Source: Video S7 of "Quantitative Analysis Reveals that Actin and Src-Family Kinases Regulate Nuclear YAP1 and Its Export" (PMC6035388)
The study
The authors use photobleaching and mathematical modelling to measure how the transcriptional regulator YAP1 moves within and between nucleus and cytoplasm in immortalised mouse mammary fibroblasts, either normal (NF1) or carcinoma-associated (CAF1).

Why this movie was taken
It shows FLIP (fluorescence loss in photobleaching) of two YAP1 mutants fused to EYFP. 5SA has five serines mutated and cannot bind 14-3-3; S94A cannot bind TEAD transcription factors. EYFP signal reports where the fusion protein is. One small square (about 4.4 µm²) in the nucleus of one cell per field is bleached repeatedly between frames; the small box in the panels probably marks it. Other cells in the field are not targeted. Top row 5SA, bottom row S94A; left half NF1, right half CAF1. Each field appears twice, in greyscale and in pseudocolour (apparently blue low, red high; no colour key given). Confocal, one image about every 2 s, printed clock 0 to 301 s. Scale bar 10 µm.

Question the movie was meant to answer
How does EYFP signal change over time in the nucleus and cytoplasm of bleached cells, and does this differ between mutants or cell types?

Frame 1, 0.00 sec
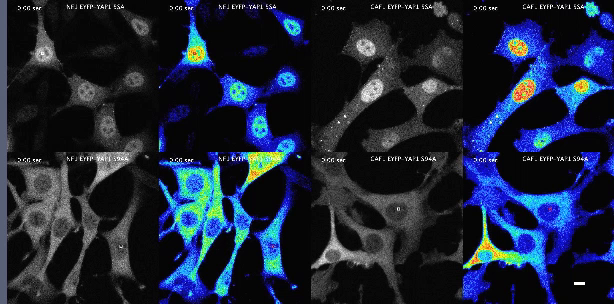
YAP1 carries mechanical and Hippo-pathway signals into the nucleus, where it has no DNA-binding domain of its own and works by docking on TEAD factors. From other work, LATS kinases phosphorylate its serines, which lets 14-3-3 bind and favours cytoplasmic YAP1, while the protein shuttles through nuclear pores. Each mutant removes one of these partners: 5SA escapes 14-3-3, and S94A cannot hold TEAD.

Before appreciable depletion, the two proteins already distribute differently. 5SA is concentrated in nuclei of both NF1 and CAF1 cells (about 1.7 and 2.4 times the cytoplasm in the two targeted cells), leaving dark gaps that are probably nucleoli, yet a dimmer cytoplasmic pool remains. S94A fills the cytoplasm, and most nuclei hold only about 0.5 to 0.6 of the level around them, equally in NF1 and CAF1, as expected if TEAD normally helps retain YAP1. These are steady-state ratios, so they cannot show whether import, export or binding sets them. Expression also varies widely between neighbours, so brightness should be compared within a cell.

Repeated bleaching of one nuclear spot should turn that nucleus into a sink. Mobile molecules should darken the whole nucleus, and cytoplasmic signal should fall only as fast as YAP1 crosses the envelope. Untargeted neighbours report incidental bleaching. A few bright cytoplasmic puncta in a CAF1 5SA cell may be aggregates or vesicles.

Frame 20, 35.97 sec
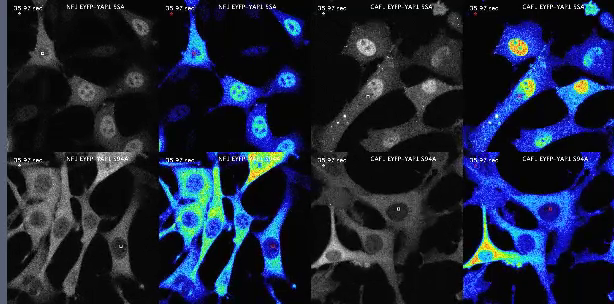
The bleached spot now acts as a sink, and 5SA reaches it from the rest of the nucleus more slowly than S94A does. 5SA is lost first around the spot in both cell types: the NF1 nucleus has a brighter rim by about 5 s, and the far end of the longer CAF1 nucleus keeps most of its signal at 36 s. About 8 to 10 µm from the spot, 5SA still holds about 70% of its starting signal in NF1 and CAF1 alike, against less than half close to it. The far end in CAF1 stays bright mainly because it lies farther from the spot.

The targeted S94A nuclei darken more evenly, from roughly 50–60% left near the spot to about 60% farther away. That flatter gradient fits freer movement when TEAD cannot hold the protein. In other human cells, S94A is almost entirely mobile in the nucleus, whereas YAP binds DNA for about 2 s or 20 s at a time (PMC12293108).

The cytoplasm of every targeted cell has lost only about a tenth, so crossing the envelope is slower than mixing inside the nucleus. Untargeted neighbours hold their signal, so imaging alone cannot explain these losses.

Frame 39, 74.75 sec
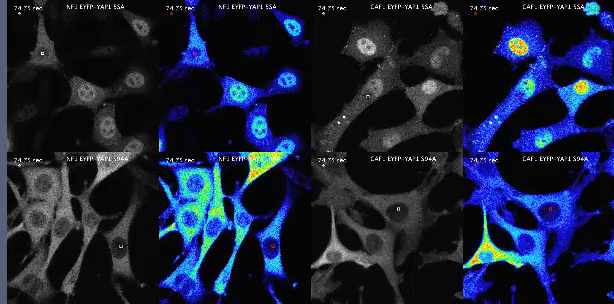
The targeted cells have moved from draining the nucleus to draining the whole cell, with nuclear import now supplying the sink. In NF1, the targeted 5SA nucleus has fallen to the level of its surrounding cytoplasm, and both keep fading, the nucleus to about 40% of its start and the cytoplasm to about 76%. Both targeted S94A nuclei also keep draining, to about a third in NF1 and a half in CAF1, while their cytoplasm falls to about 80%. So S94A probably still enters nuclei, and its low nuclear level does not mean it is shut out: TEAD binding seems to matter for retention rather than entry. TEAD could also act by covering an export signal, because in the related protein TAZ the export signal lies within the TEAD-binding domain (PMC6251892). Some cytoplasmic loss could instead come from the bleaching beam crossing cytoplasm above and below the nucleus.

In CAF1, the far end of the 5SA nucleus loses signal steadily but remains its brightest part. This pool is therefore exchanging, not permanently fixed, which fits transient binding, probably to TEAD on chromatin. Neighbours stay largely unchanged, so the fading belongs to the targeted cells.

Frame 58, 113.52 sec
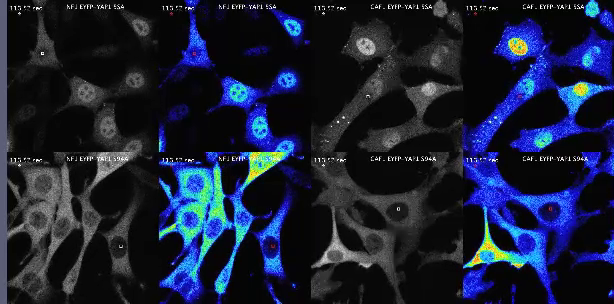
Nuclear exchange keeps feeding the sinks, and the part of the CAF1 5SA nucleus farthest from the spot is still the slowest pool to drain. It fades gradually over these 39 s, from about 60% to 50% of its start, but still exceeds its cytoplasm about 1.7-fold, while untargeted 5SA nuclei hold nearly steady. Steady loss without a plateau fits molecules that bind, probably to TEAD, release and rebind before reaching the spot. The dark gaps in this nucleus keep their places, so the nucleus has not slid away from the spot: the end around the spot has emptied to the level of the cytoplasm, and the gradient still lies inside one nucleus. The cytoplasmic puncta persist as their surroundings dim, so they probably exchange poorly.

In NF1, the targeted 5SA nucleus loses about another quarter of its signal and drops slightly below the cytoplasm around it, as expected once entry through the envelope limits supply. Both targeted S94A nuclei stay far dimmer than their cytoplasm. The NF1 S94A cytoplasm dims a little and the CAF1 cytoplasm barely changes, so crossing the envelope, not nuclear mixing, probably limits S94A loss.

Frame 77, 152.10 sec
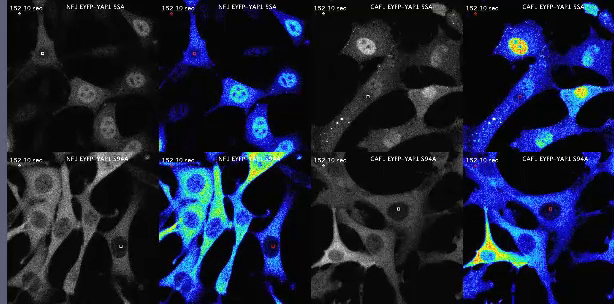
The last large nuclear store is running down: in the targeted CAF1 cell, the far end of the 5SA nucleus fades steadily to about 40% of its start, yet it remains about 1.6 times as bright as its cytoplasm. Its decline shows no pause, so most of this pool can reach the bleach spot, and any binding, probably to TEAD, must be reversible within tens of seconds to minutes. Untargeted 5SA nuclei keep clear nuclear enrichment with about 90 to 95% of their signal, so the loss is not mainly from imaging. Because the spot lies toward one end of this nucleus, the delay probably combines distance with binding.

The targeted NF1 5SA cell keeps draining in both compartments, its nucleus to about a quarter and its cytoplasm to just under 60% of their starts, with the nucleus slightly the dimmer. Both S94A nuclei stay nearly empty or low inside brighter cytoplasm that dims slightly, as expected if entry through the envelope is the slow step and arriving molecules are quickly bleached.

The cytoplasmic puncta in the CAF1 5SA cell persist, again suggesting poor exchange, and the brightest drifts a few micrometres away from the nucleus.

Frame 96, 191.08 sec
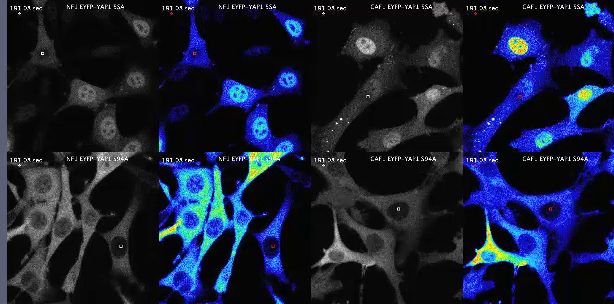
The targeted cells have probably entered a slow, late phase in which nucleus and cytoplasm lose YAP1 together, each cell's pace set by its slowest exchange step. In the CAF1 5SA cell, both compartments fade slowly, and the nucleus, still showing dark gaps, keeps about 1.5 times the cytoplasmic signal. This could be 5SA that is still binding and releasing, probably at TEAD sites, or 5SA that leaves the nucleus slowly. At equal distance from the spot, the CAF1 and NF1 5SA nuclei have drained by nearly the same fraction, so this cell's slower loss overall reflects its longer nucleus and off-centre spot and is weak evidence for a cell-type difference.

The NF1 5SA cytoplasm loses about a fifth of what remained, the fastest cytoplasmic drain of the four. S94A nuclei remain low while the surrounding cytoplasm dims gradually and about equally in NF1 and CAF1, consistent with slow continuing entry into the sink.

Untargeted nuclei hold their nuclear-to-cytoplasmic patterns, so general imaging loss remains small. One bright CAF1 5SA neighbour draws back from the targeted cell and loses visible contact with it between about 160 and 180 s, while its nucleus stays rich in 5SA.

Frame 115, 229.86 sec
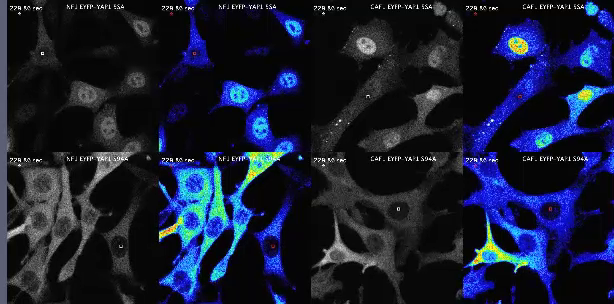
The CAF1 5SA nucleus continues to drain but has not levelled with its cytoplasm: its far end keeps about 30% of its starting signal, still about 1.5 times the cytoplasm, with dark gaps faintly visible. Nucleus and cytoplasm now fade at similar rates, so this excess behaves like a slowly exchanging pool, and no immobile fraction is evident so far. That fits reversible binding, probably to TEAD, though slow exit from the nucleus would look the same. The NF1 5SA nucleus instead sits slightly below its surrounding cytoplasm; its nucleus is rounder, started less enriched and lies wholly near the spot, so this need not be a cell-type difference. The CAF1 puncta still stand out, again suggesting poor exchange.

S94A keeps low targeted nuclei inside brighter cytoplasm that dims only slightly, as expected if entry remains limiting. Untargeted neighbours keep their nuclear-to-cytoplasmic patterns. One NF1 S94A neighbour loses the anchorage of a long process: after holding its place, the tip recoils about 10 µm between about 222 and 230 s, leaving a thin strand behind. Such a quick release suggests that an adhesion failed under tension, which the movie does not report directly.

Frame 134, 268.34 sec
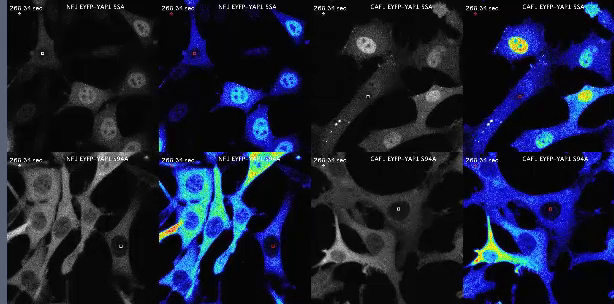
Over these 38 s each targeted cell stays in its late state with only modest further dimming. The CAF1 5SA nucleus and cytoplasm fade together, so the nucleus keeps about 1.4 times its cytoplasm, while the NF1 5SA nucleus stays slightly below its own. In neither does nuclear enrichment recover, so import never outpaces destruction at the spot.

S94A keeps its step across the envelope, with low targeted nuclei inside brighter cytoplasm that fades only slightly in both cell types. Untargeted S94A nuclei hold a low but clear signal, so these nuclei normally contain mobile S94A, probably maintained by continuing import.

TEAD is not the only candidate for the mutant difference, because S94A should also still bind 14-3-3, whereas 5SA cannot. Cytoplasmic tethering could therefore slow S94A's entry while 5SA's cytoplasm drains more completely; without wild-type YAP1 here, the two causes cannot be separated.

The CAF1 5SA puncta persist. The NF1 S94A neighbour draws its process in by about another 6 µm, far more slowly than its first recoil. Other neighbours keep their patterns.

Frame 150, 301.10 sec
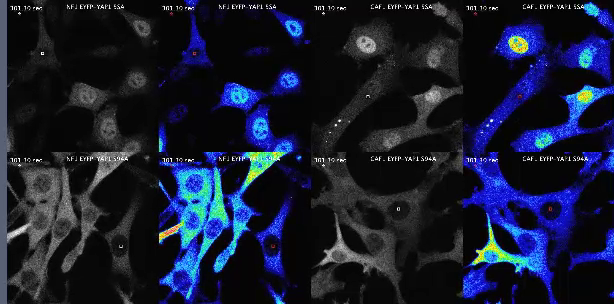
The targeted cells have changed little in these last 33 s. The NF1 5SA nucleus ends near 15% of its starting signal, slightly below its cytoplasm. The far end of the CAF1 5SA nucleus ends near 25% and keeps a faint excess, about 1.4 times its cytoplasm. So most of even the protein that started out concentrated in the nucleus was exchangeable within five minutes, though a small fixed remainder in CAF1 cannot be excluded. The targeted S94A nuclei stay low inside brighter cytoplasm, so molecules entering through the pores are still destroyed about as fast as they arrive. Untargeted neighbours keep 5SA-rich or S94A-poor nuclei, most with about 80% or more of their signal, which ties most of the loss to the bleach spot.

The mutants therefore differ more clearly than the cell types: 5SA cytoplasm ends at about 30 to 40% of its start, whereas S94A cytoplasm keeps about 55% in both NF1 and CAF1. Loss of 14-3-3 tethering in 5SA and loss of TEAD retention in S94A could both contribute. At equal distance from the spot the two 5SA nuclei drained alike, so the slower CAF1 nucleus is not good evidence for a cell-type difference.

The CAF1 5SA puncta persist and barely move.

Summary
YAP1 shuttles through nuclear pores. TEAD can hold it in the nucleus and 14-3-3 in the cytoplasm; 5SA cannot bind 14-3-3, and S94A cannot bind TEAD. At 0 s, 5SA was concentrated in nuclei, whereas S94A was mostly cytoplasmic, with nuclei at about 0.5–0.6 of their surroundings in both cell types. The bleached spot then acted as a sink. In NF1, 5SA's nuclear excess was gone by about 75 s; the nucleus then sank slightly below its cytoplasm as both drained. In CAF1, the end of the 5SA nucleus away from the spot drained last, to about a quarter of its start, and stayed about 1.4 times its cytoplasm at the end. Most 5SA therefore exchanged, with at most a small fixed remainder. S94A nuclei darkened more evenly than 5SA nuclei, as expected without TEAD binding, and then stayed low while their cytoplasm fell slowly to about 55%. Crossing the envelope is therefore slower than mixing inside the nucleus. Untargeted cells mostly kept about 80% or more of their signal, so most loss came from the spot. TEAD retention and 14-3-3 tethering could both explain the mutant difference.

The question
The movie answers partly. The mutant difference is clear: 5SA loses its strong nuclear excess and its cytoplasm falls to about 30–40%, whereas S94A nuclei empty inside a cytoplasm that keeps about 55% (compare 0, 75 and 301 s). Both mutants therefore shuttle, and S94A's slow cytoplasmic loss suggests limited entry. No cell-type difference is established. CAF1 seemed to lose nuclear 5SA more slowly, but its nucleus was longer and the spot lay toward one end; at equal distance from the spot, NF1 and CAF1 5SA drained alike. S94A cytoplasm fell equally in both. With one targeted cell per condition and no wild-type YAP1, the movie cannot separate import, export and binding.

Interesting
1. Bright cytoplasmic puncta in the targeted CAF1 5SA cell persist while their surroundings dim, and the brightest drifts about 5 µm away from the nucleus between about 36 and 230 s. They could be aggregates, condensates or vesicles; poor exchange is likely, identity unknown. Bleach single puncta, co-stain for lysosomes, and check untransfected cells for autofluorescence.

2. 5SA leaves dark gaps inside nuclei, still visible in untargeted cells at 301 s. They are probably nucleoli (fairly confident), so YAP1 may be excluded or lack binding sites there. Co-image a nucleolar marker and compare free EYFP and a 5SA/S94A double mutant.

3. An untargeted NF1 S94A cell holds a long process in place until about 220 s; its tip then recoils about 10 µm in 8 s, leaving a thin strand, and shortens more slowly to 301 s. The speed suggests an adhesion giving way under tension, but any link to YAP1 is a guess; it may be ordinary migration or light stress. Because shape and tension can affect YAP1, track nuclear-to-cytoplasmic ratio during retraction in wild-type and mutant cells, with low-light controls.

